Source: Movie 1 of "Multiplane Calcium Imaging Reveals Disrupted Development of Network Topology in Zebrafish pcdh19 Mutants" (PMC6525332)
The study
The authors use two-photon calcium imaging of zebrafish larvae at 3 to 6 days post-fertilization (dpf), and graph theory, to compare spontaneous brain activity in wild-type larvae and in mutants lacking the cell adhesion molecule protocadherin-19 (pcdh19).

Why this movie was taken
It is an example of the raw recordings from a wild-type larva at 3 dpf, the baseline for the mutants. The larva is unanaesthetized and held dorsal side up in agarose, with no stimulus given. Nearly all neurons express the calcium sensor GCaMP6s (elavl3 promoter), shown in greyscale; brighter means higher calcium. Recordings sample the midbrain and hindbrain. Each frame is a maximum intensity projection of all imaged planes (12 planes, 10 µm apart), slightly blurred for display. Stacks were taken every 1 s for 15 min; the file has 424 frames, so which part is shown, or whether frames were skipped, is not stated. No clock, scale bar or region labels are visible.

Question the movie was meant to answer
What does spontaneous neural activity look like across the imaged brain at this age, where and when does it occur, and how are signals in different places related in time?

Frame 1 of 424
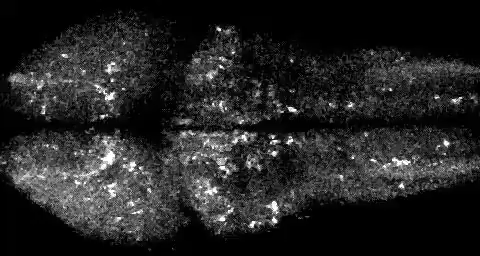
This is the midbrain and hindbrain of a 3 dpf larva, a young network whose neurons fire without any stimulus. From their shape, the paired lobes at one end are probably the optic tecta; past a dark gap near the midbrain–hindbrain boundary lie the cerebellar region and the hindbrain, tapering toward the spinal cord, with the dark midline probably ventricle. When a neuron fires, calcium enters through voltage-gated channels and GCaMP6s brightens, then fades over a second or more, so each signal is a slow, smoothed report of spiking. Retinal axons begin to connect with the tectum from about 2 dpf and to drive it near 3 dpf, and tectal neurons are already spontaneously active at this stage (PMC6021757). The recording asks where and when spontaneous activity arises and which regions share it, as a baseline for larvae lacking the adhesion molecule pcdh19.

At this moment calcium is raised in scattered small clusters rather than across whole regions: in both tecta, densely in the anterior hindbrain, and in sparser spots near the midline and along the caudal hindbrain. Most tissue stays dim. One frame cannot separate firing cells from those with high resting calcium or strong sensor expression, and the projection merges depths, so a bright patch may combine several cells.

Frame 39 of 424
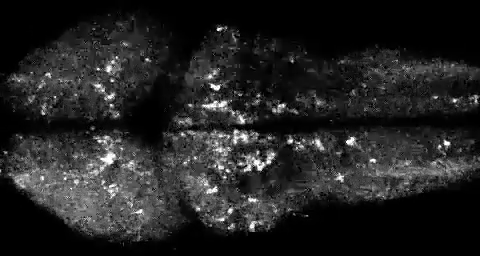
Hindbrain neurons fire in brief local bursts that recur, against a background of spots that barely change. The clearest burst is in a group at the lateral edge of the anterior hindbrain: its calcium rises strongly near frame 7, is back near baseline by 14, rises again by 26, and has mostly faded by 39. Near frame 7 a mirror-image patch across the midline lights up too, but not clearly at 26, so the two sides are only sometimes active together. Commissural connections or a common input could couple them; sparse data cannot tell coupling from chance.

A medial group, forming a curved band beside the midline, brightens over the early frames as short parallel streaks at the mirror-image place across the midline fade. At 33 the band dips just as the streaks flare, and by 39 the band is strong and they are silent. The two sides may therefore take turns, perhaps through crossed inhibition, though one clear exchange proves little; the band shows no fixed timing with the lateral group. Small caudal hindbrain groups also switch on and off separately. By contrast, spots in both medial tecta stay bright throughout, suggesting high resting calcium, strong sensor expression or sustained firing. No wave crosses the brain.

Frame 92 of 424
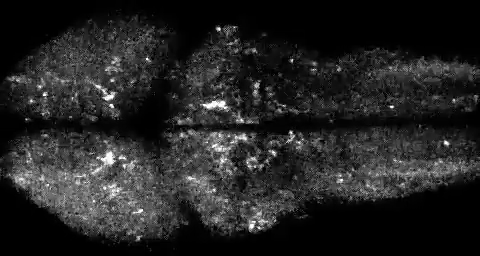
Tectal neurons now join in with sudden, brief bursts. Near frame 48 calcium surges within a frame in a compact patch in the caudal half of one tectum, with only a faint rise in the caudal half of the other; at 90 the balance is reversed, with a strong oblique patch in the second tectum and a weak mirror-image one in the first. Each fades within a few frames. Matching places thus fire together but unequally, which suggests a shared drive or coupling across the midline that recruits each local assembly to a different degree. Retinal waves occur near this age, but in the tectum they mostly start in the anterior neuropil (PMC5025778), so they fit these caudal flashes poorly.

In the hindbrain, a lateral group peaks later, near 65–70, without a clear mirror-image partner. The curved band peaks near 41, 55 and 81, while the streaks across the midline peak near 50, 60, 71 and 90, so the two sides alternate repeatedly. Just rostral to the band, a separate medial group keeps its own time, weak at 65 and strong at 74. A caudal spot beside the midline stays bright to about 60, then drops out.

The medial tectal spots are less constant than I noted: from 57 an oblique streak strengthens in one tectum and another appears opposite by 65, so part of that signal is probably activity, perhaps in neurites.

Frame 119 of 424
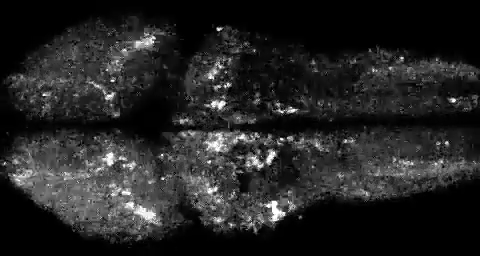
Both tecta become active together: at frame 119 calcium is high in matching patches toward the caudolateral edge of each lobe, neither of which was bright at 118. The two sides are more equal than at 48 or 90, and the places are close to those at 90, which favours shared input or coupling across the midline over chance. Independent waves in the two eyes would not be expected to align. The projection also means some signal may come from deeper midbrain.

In the hindbrain, a lateral group fires near 115, and a neighbouring, more caudal group is bright at 119 with the tectal patches, without an equally strong mirror partner. Activity may have passed between neighbours, or separate assemblies may have fired in turn. The curved medial group dims near 97 while the streaks across the midline are active, strengthens at 101–105 as they fall silent, weakens by 115 as they return and is strong at 119 once they fade: two more left–right exchanges. On the streaks' side, a more rostral paramedian spot stays bright throughout, consistent with sustained firing or strong expression.

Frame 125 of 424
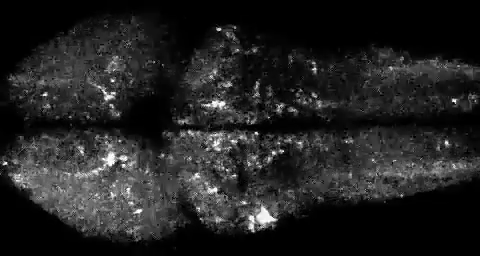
The two tectal patches fall silent together: calcium has dropped to less than half its peak rise on both sides by frame 120 and neither patch stands out by 121. A matched rise and fall strengthens the case for a brief shared drive. The drop within a frame or two suggests firing stopped abruptly, since GCaMP6s itself clears slowly; if frames were skipped, the true decay is longer.

In the lateral hindbrain, the group active at 119 fades by 121–122, then neurons just rostral and lateral to it ignite from 123 and are strongest at 125. Activity moving back rostrally argues against steady caudal spread and favours neighbouring, perhaps overlapping, assemblies taking turns. No comparable lateral mirror patch appears. The curved medial group fades from 122 as the streaks at its mirror-image place brighten to a peak at 124. This is another left–right handover, consistent with crossed inhibition; that the lateral burst falls in the same frames may be coincidence. Just rostral to the band, the medial group on the same side also goes quiet by 123.

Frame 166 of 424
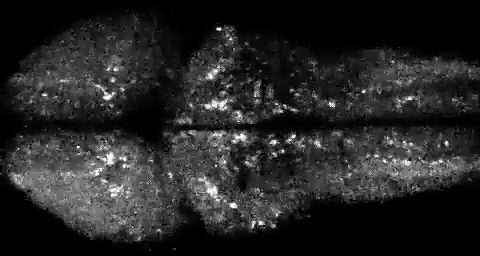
The two sides of the medial hindbrain keep alternating. At frame 132 the streaks are strong and the curved band weak; by 139–145 the band is strong and the streaks nearly silent; the band is reduced near 155, back by 159, and at its lowest by 166 while the streaks are strong again. The repetition supports crossed inhibition. The lateral assembly on the band's side is strong to 132, quiet by 139–145, and fires more weakly near 149–155 and 163, without a fixed relation to the band.

A broader event gathers by 166: an oblique patch near the midbrain–hindbrain boundary, probably in the cerebellar region or anterior hindbrain, brightens with a roughly mirror-image patch across the midline, and many caudal hindbrain cells on both sides rise with them. Commissural coupling or a shared drive, perhaps descending or premotor, could explain this joint recruitment, though it is one event. A spot just caudolateral to the first patch stays bright from 152 to 166, outlasting the nearby lateral burst. No tectal burst like that at 119 is evident.

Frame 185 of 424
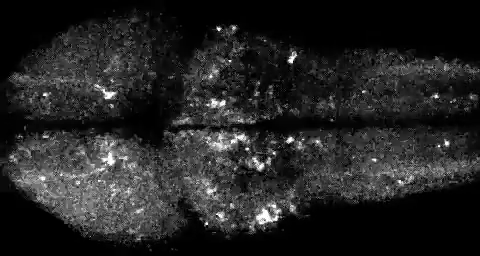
The lateral hindbrain assembly fires at least twice, and its active members shift within a fixed territory. A compact cluster is bright at frame 172, activity is more dispersed by 175 and weaker at 179, a slightly more caudal column lights up at 182, and a broad, strong patch follows at 185. This patchwork suggests overlapping subgroups recruited in different combinations, probably through local excitation, rather than a travelling wave.

The curved medial band is weak through 169–179 while the streaks across the midline are active, peaking near 178; by 185 the streaks have faded and the band is strong. The band follows its mirror-image partner, as crossed inhibition would predict, and only happens to coincide with the lateral burst at 185.

Across the midline, a small lateral cluster emerges by 179 and is strong at 182–185, near the caudal part of the active territory but not its exact mirror. Shared drive is possible, though it rises before the main patch peaks. The paired patches near the midbrain–hindbrain boundary fade on both sides by 172 as the caudal hindbrain cells settle too, consistent with common input. Medial tectal streaks persist without a tectal burst.

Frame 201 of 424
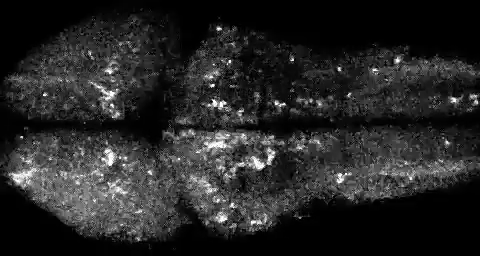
The lateral hindbrain assembly completes another cycle: its burst fades by frame 190, stays quiet at 193, fires strongly again at 196–198 and is mostly over by 201. The curved medial band nearly vanishes at 190–193, exactly when the streaks at its mirror-image place are prominent, begins recovering at 196 and is strongest at 201 as they fade. This is the same left–right alternation as before, and it does not depend on what the lateral cells do.

A second medial pair, just rostral, behaves the same way. Its members on the band's side are quiet at 193 and strong by 196–201, while those across the midline weaken. Crossed inhibition may therefore be a repeated motif along the anterior hindbrain.

The small lateral cluster across the midline fades slowly through 201 and does not follow the new burst, weakening my suggestion of shared drive.

In the tecta, a faint caudal flash in one lobe at 190 has no clear partner; one medial patch enlarges by then, and the opposite streak is more extensive at 196 and 201. A rostral tectal patch turns on by 193 and persists without a clear partner, so tectal activity here is largely local.

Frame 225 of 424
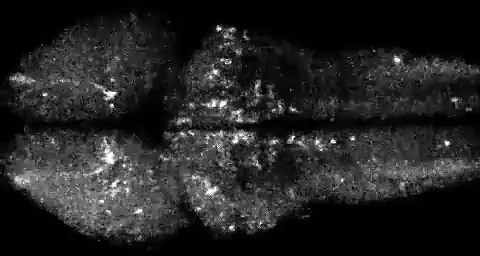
The two sides of the medial hindbrain keep taking turns. The curved medial band is strong to frame 205, nearly silent at 209, only partly active at 213–217, brighter at 221 and weak again at 225. Across the midline, the short parallel streaks, perhaps neurites, are evident at 209–217, fade at 221 and return at 225. This strengthens the case for left–right alternation, probably through crossed inhibition, although partial overlap at 213–217 argues against a strict switch. In older larvae, an anterior hindbrain oscillator that biases turning and paces gaze shifts alternates this way (PMC4841782, PMC5608914); whether these are its precursors is a guess.

The lateral assembly fires only a modest burst near 213 and is quiet by 217, so it is not locked to the band. Caudally, a paramedian row becomes distinct on the band's side by 225, as cells opposite fade.

The rostral tectal patch weakens after 205, and one in the opposite lobe is bright at 225, again showing largely one-sided activity.

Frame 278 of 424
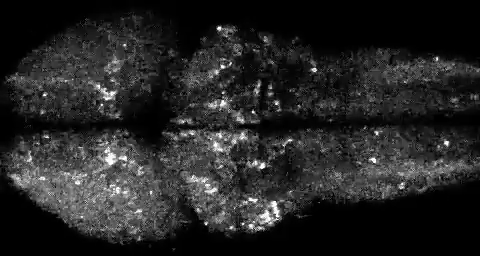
The two sides of the medial hindbrain alternate more cleanly than before. The curved band is strong at frames 234–243, while the parallel streaks across the midline are quiet. The streaks are active at 251–260 as the band dims, the band returns at 269 as they vanish, and by 278 they are back and the band is only partly active. Repeated reversals make chance less likely and support crossed inhibition, with recurrent excitation probably sustaining each active phase. In the older-larva turning oscillator, GABAergic lateral clusters send projections across the midline (PMC4841782). That would suit this pattern, but its identity here is unproven.

Other cells are less tightly bound. The paramedian row on the band's side is bright with the band at 234–243 but also with the streaks at 256–264, so it is not tied to either phase. At 234–243 a patch across the midline, caudal to the silent streaks, is strong too, so the rivalry is not simply one whole side against the other.

The lateral assembly fires strongly at 251 and 278, when the band is weak, but partly overlaps it at 269: a loose bias, not locking. Medial tectal signal persists without a broad burst.

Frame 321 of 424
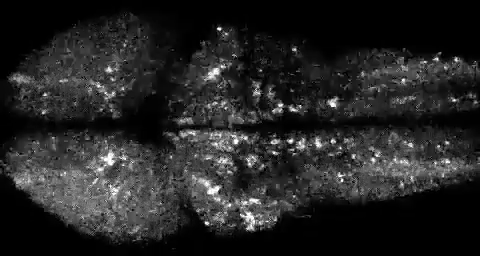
The left–right rhythm of the medial hindbrain speeds up. The curved band is strong near frames 283–285, 295 and 304–307, and the streaks across the midline answer near 290, 298–302 and 310–321, so three exchanges fit into about 35 frames. The band's partial activity at 298–302 shows that any crossed suppression is incomplete. The paramedian row is prominent from 289 to 299 through both phases, so it follows a separate rhythm.

One tectum fires a compact burst at 301–302 in its caudal half, close to the patch active at 48, with no clear partner in the other lobe. Local tectal assemblies can therefore ignite alone, probably through recurrent excitation.

By 321 both boundary patches, paramedian cells on both sides and many caudal hindbrain cells are active together. This repeats the broad event near 166 and makes a shared excitatory drive more likely.

The lateral assembly still overlaps the band at 285, is quiet by 303–307, then fires at 314–318 and in more rostral members at 321. In one tectum, a rostral patch brightens at 314–321 without a clear partner.

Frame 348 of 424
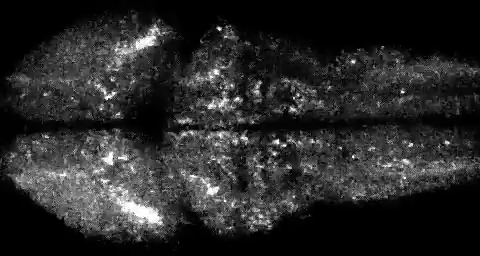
The two tecta fire together again: by frame 348 calcium surges in matching oblique patches along the caudolateral part of each lobe, absent at 347. They lie close to the pairs active at 90 and 119, so coincidence is now unlikely and a recurring shared drive or coupling across the midline more so. The intertectal neurons described so far are GABAergic (PMC6884480), so a common excitatory input fits a synchronous burst better than excitation by those cells. Unequal strength suggests that each tectum still recruits its own local assembly. Hindbrain cells just caudal to the streaks flash in the same frame, so the drive may reach beyond the midbrain. Deeper midbrain cells or light reaching both eyes remain possible sources.

The paired patches near the midbrain–hindbrain boundary also covary again, bright on both sides at 321, weaker at 330 and strong by 339–343, when caudal hindbrain cells on both sides join them. Whether this helps trigger the tectal burst is a guess.

In the medial hindbrain the curved band is strong at 330 while the opposite streaks are silent, then the streaks take over from 339 and stay strong to 348, another reversal. The lateral assembly and caudal paramedian cells quieten by 330.

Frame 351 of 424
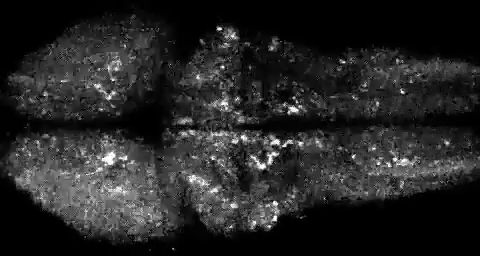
The paired tectal burst ends almost as one. Calcium on both sides is still high at frame 349, has fallen to about a third of its peak rise by 350 and leaves only a remnant at 351, slightly more in the stronger lobe. This repeats the shutdown after 119 and fits a single brief volley shared by the two tecta, followed by sensor decay at similar rates. In the weaker lobe a small, more medial group brightens from 349 and persists, so local activity continues there.

The medial hindbrain reverses again, this time gradually: the streaks fade steadily from 347 to 351 as the curved band strengthens, leaving one bright cluster on the streak side. The graded handover suits mutual inhibition that builds as one side tires; its timing around the tectal burst may be chance. Cells just caudal to the streaks, lit with the tecta at 348, fade in parallel with them. Lateral assembly cells join at 350–351, overlapping the band. The boundary patches weaken on both sides, less completely on the band's side.

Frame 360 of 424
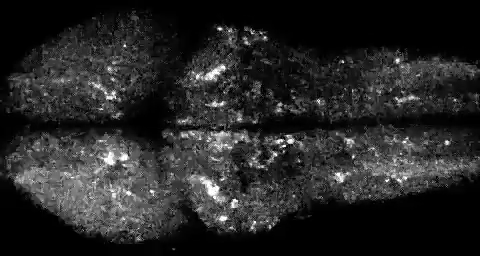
The paired patches near the midbrain–hindbrain boundary fire together again, now with the caudal hindbrain. Calcium builds over a few frames on both sides at nearly the same time from about 357 and is strong in two mirror-image oblique groups by frame 360, while caudal hindbrain cells on both sides rise with them. The same combination appeared at 166, 321 and 343, which makes chance a poor explanation and favours a shared drive. No paired tectal burst accompanies it so far, so this drive is separable from the tectal one.

The lateral hindbrain assembly fires a compact burst at 352–355 and has mostly faded by 359–360. A smaller lateral cluster across the midline joins at 352–354, so the two sides are loosely coupled. The curved band is strong during this burst, confirming that it does not oppose the lateral cells.

The band then dims gradually, yet the opposite streaks have barely begun to rise by 360, and the one bright cluster on their side fades too. Each active phase may therefore end through its own fatigue or adaptation, with the other side taking over only once released.

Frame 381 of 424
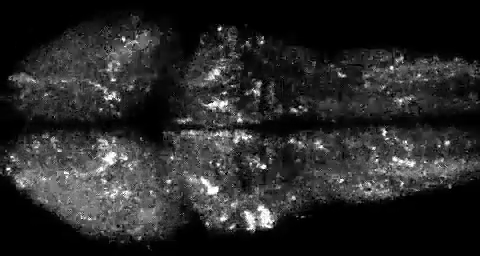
The lateral hindbrain assembly goes from quiet to a strong burst through partial recruitment: scattered members flicker at frame 367, a compact caudal subgroup fires at 374 and has faded by 377, and dense clusters ignite by 381. The failed starts suggest that recurrent excitation must recruit enough cells before a full burst takes hold. No lateral mirror patch matches it.

In the medial hindbrain, the curved band peaks weakly near 367 and stays modest, while the opposite streaks build from 371 to a peak at 377–380 and have only just begun to fade by 381. The rostral medial pair exchanges too: its group on the band's side is strong at 371–374 and quiet by 381, when its partner across the midline has brightened. Both pairs thus keep a side-to-side rhythm, each on its own schedule.

A lateral row in the caudal hindbrain, on the streaks' side, fires briefly near 367. The boundary patches stay bright on both sides, and caudal hindbrain cells swell on both sides near 380, again suggesting a shared drive. At 381 neurons in the caudal half of one tectum fire abruptly and its rostral tip is active, while the other shows at most a faint matching rise.

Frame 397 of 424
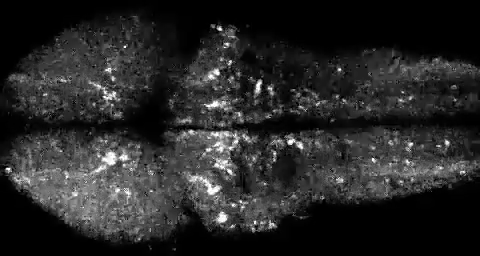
A shared excitatory event probably recruits much of the hindbrain near frame 389. Both patches by the midbrain–hindbrain boundary peak together, as a paramedian row and many caudal cells on the band's side brighten and caudal cells opposite rise in step. The caudal activity largely fades by 394, while the paramedian row and boundary patches linger. The tecta show no paired burst, so this hindbrain drive again acts without one.

The medial left–right rhythm continues through it. The curved band, now a compact hook beside the midline, is strong at 384–387 while the streaks across the midline are weak. It fades through 389 and stays low as the streaks rise to a peak near 392, dip at 393–394 and are strong at 397. This clean reversal again supports crossed inhibition. The group just rostral to the band rebuilds from 392 to 397, when its partner across the midline is also fairly active, so the rostral pair is briefly less exclusive.

The lateral assembly's burst breaks up by 384–386 and is mostly over by 392, though one rostral cluster persists.

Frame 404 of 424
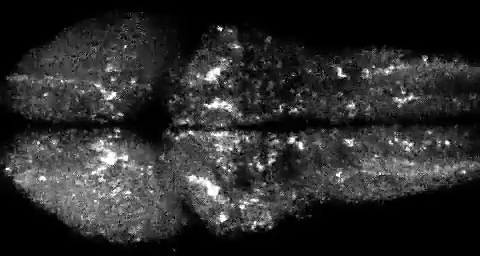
A second broad excitatory event recruits the hindbrain, ending a fairly stable state. From frame 397 to 402 the streaks stay strong with slight fading and the curved band stays quiet. At 403–404 both patches by the midbrain–hindbrain boundary strengthen, and scattered caudal hindbrain cells light up on both sides, including a lateral row on the streaks' side. The same pairing of boundary patches with caudal cells was seen near 166, 321, 343, 360 and 389, so a shared drive, perhaps from descending or premotor neurons, now seems likely. No tail movement is recorded to test this. The tecta again show no paired burst, although their medial spots are unusually bright.

The streaks drop out by 404 as this drive arrives, and the curved band begins to return as a small hook beside the midline. The handover is gradual but in the usual direction, so the broad event does not silence both sides of the medial rhythm; whether it helps reset it is unknown. The lateral assembly is only diffusely active, with its rostral cluster dimmer.

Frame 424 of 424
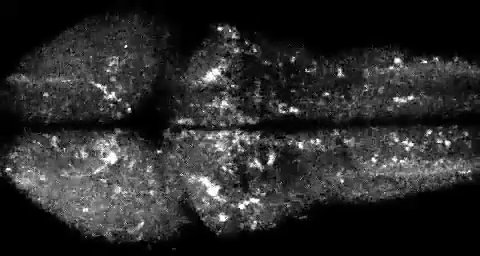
The medial hindbrain swings back to the band's side after the broad event. The curved band is already strong at frame 411, dips at 414 and is strongest at 417–419, while the streaks across the midline are nearly silent; by 421–424 the band weakens and the streaks begin to return. The rostral pair reverses too, with the medial cluster opposite shrinking to diffuse signal by 421–424 as its partner on the band's side brightens. The lateral row on the streaks' side has largely faded by 411.

In the lateral assembly a caudal cluster flashes at 414 and is nearly gone by 417, while a row just rostral to it stays active to the end. Both boundary patches persist, well above their level in the first three quarters of the movie, as does more modest caudal hindbrain signal, so excitability may have risen slowly, although a small focus change could contribute. The tecta show no paired burst.

Across the movie, this young network runs as recurring local assemblies with separate rhythms, two medial hindbrain pairs that alternate left and right throughout, and brief bilateral events in the tecta and in the boundary–caudal hindbrain set. No brain-wide wave was evident.

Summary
Neurons of the 3 dpf midbrain and hindbrain fire without a stimulus, mostly as small local assemblies that switch on and off in place. Local recurrent excitation probably ignites them, and fatigue or inhibition probably ends them. The most regular activity is left–right alternation in the medial hindbrain: the curved band and the mirror-image streaks take turns throughout (correlation −0.73, negative in every part of the movie), with successive peaks on one side about 16 frames apart. A second medial pair just rostral alternates as strongly (−0.71) but on its own schedule. The lateral hindbrain assembly on one side burst repeatedly (near frames 7, 26, 65–70, 86, 125, 185, 196–198, 251, 278, 317, 352–355 and 381), recruiting different subgroups and largely independently of its mirror counterpart. The tecta fired abrupt caudal bursts that faded within a few frames: paired at 119 and 348, unequal pairs at 90 and more faintly at 48, and essentially one-sided at 301 and 381. Patches near the midbrain–hindbrain boundary brightened with caudal hindbrain cells on both sides (near 166, 321, 343, 360, 389 and 403–404), suggesting shared drive. Some medial tectal spots stayed bright throughout, perhaps from strong sensor expression or high resting calcium.

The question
The movie answers this largely. Activity occurs in both tecta, near the midbrain–hindbrain boundary, and in medial, lateral and caudal hindbrain, as sparse, recurring local bursts. In time, three relations stand out: medial hindbrain groups are in antiphase across the midline; the tecta often fire together at matching places; and the two sides of the caudal hindbrain rise together, with the boundary patches. The lateral assembly is only loosely related to any of these. I saw no brain-wide wave. Real durations are uncertain because frames may have been skipped, the projection merges depths, and GCaMP6s blurs spike timing. The paper's 3 dpf mutant example shows two similar antiphase medial pairs, so this alternation does not obviously require pcdh19, but one larva of each kind cannot establish network structure, development or any mutant effect.

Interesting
1. Medial hindbrain alternation may be an early form of the oscillator that biases turning and paces gaze in older larvae. That circuit has GABAergic clusters with crossed projections (PMC4841782) and a period near 20 s (PMC5608914). I am confident of the alternation, but unsure of the mechanism, the true period and which of the two pairs, if either, corresponds to it. Registering cells to an atlas, recording eye and tail movements, and ablating one side would test it. If crossed inhibition matters, ablation should prolong or desynchronize the other side's active phases.

2. Tectal bursts at matching places probably reflect shared drive with unequal local recruitment. Confidence is moderate, with two strong pairs, two weaker ones and some one-sided bursts. Retinal waves in the tectum mostly start in the anterior neuropil (PMC5025778) and known intertectal neurons are GABAergic (PMC6884480), so neither is an easy source for synchronous caudal flashes. Separate planes, and recordings after removing the eyes or cutting the commissure, could separate retinal, deeper midbrain and intertectal sources.

3. Boundary patches brightening with caudal hindbrain cells may mark attempted movements. The coactivity is fairly clear in about six episodes; the motor link is a guess. Freeing the tail and filming it, or recording motor nerves under paralysis, would test it.

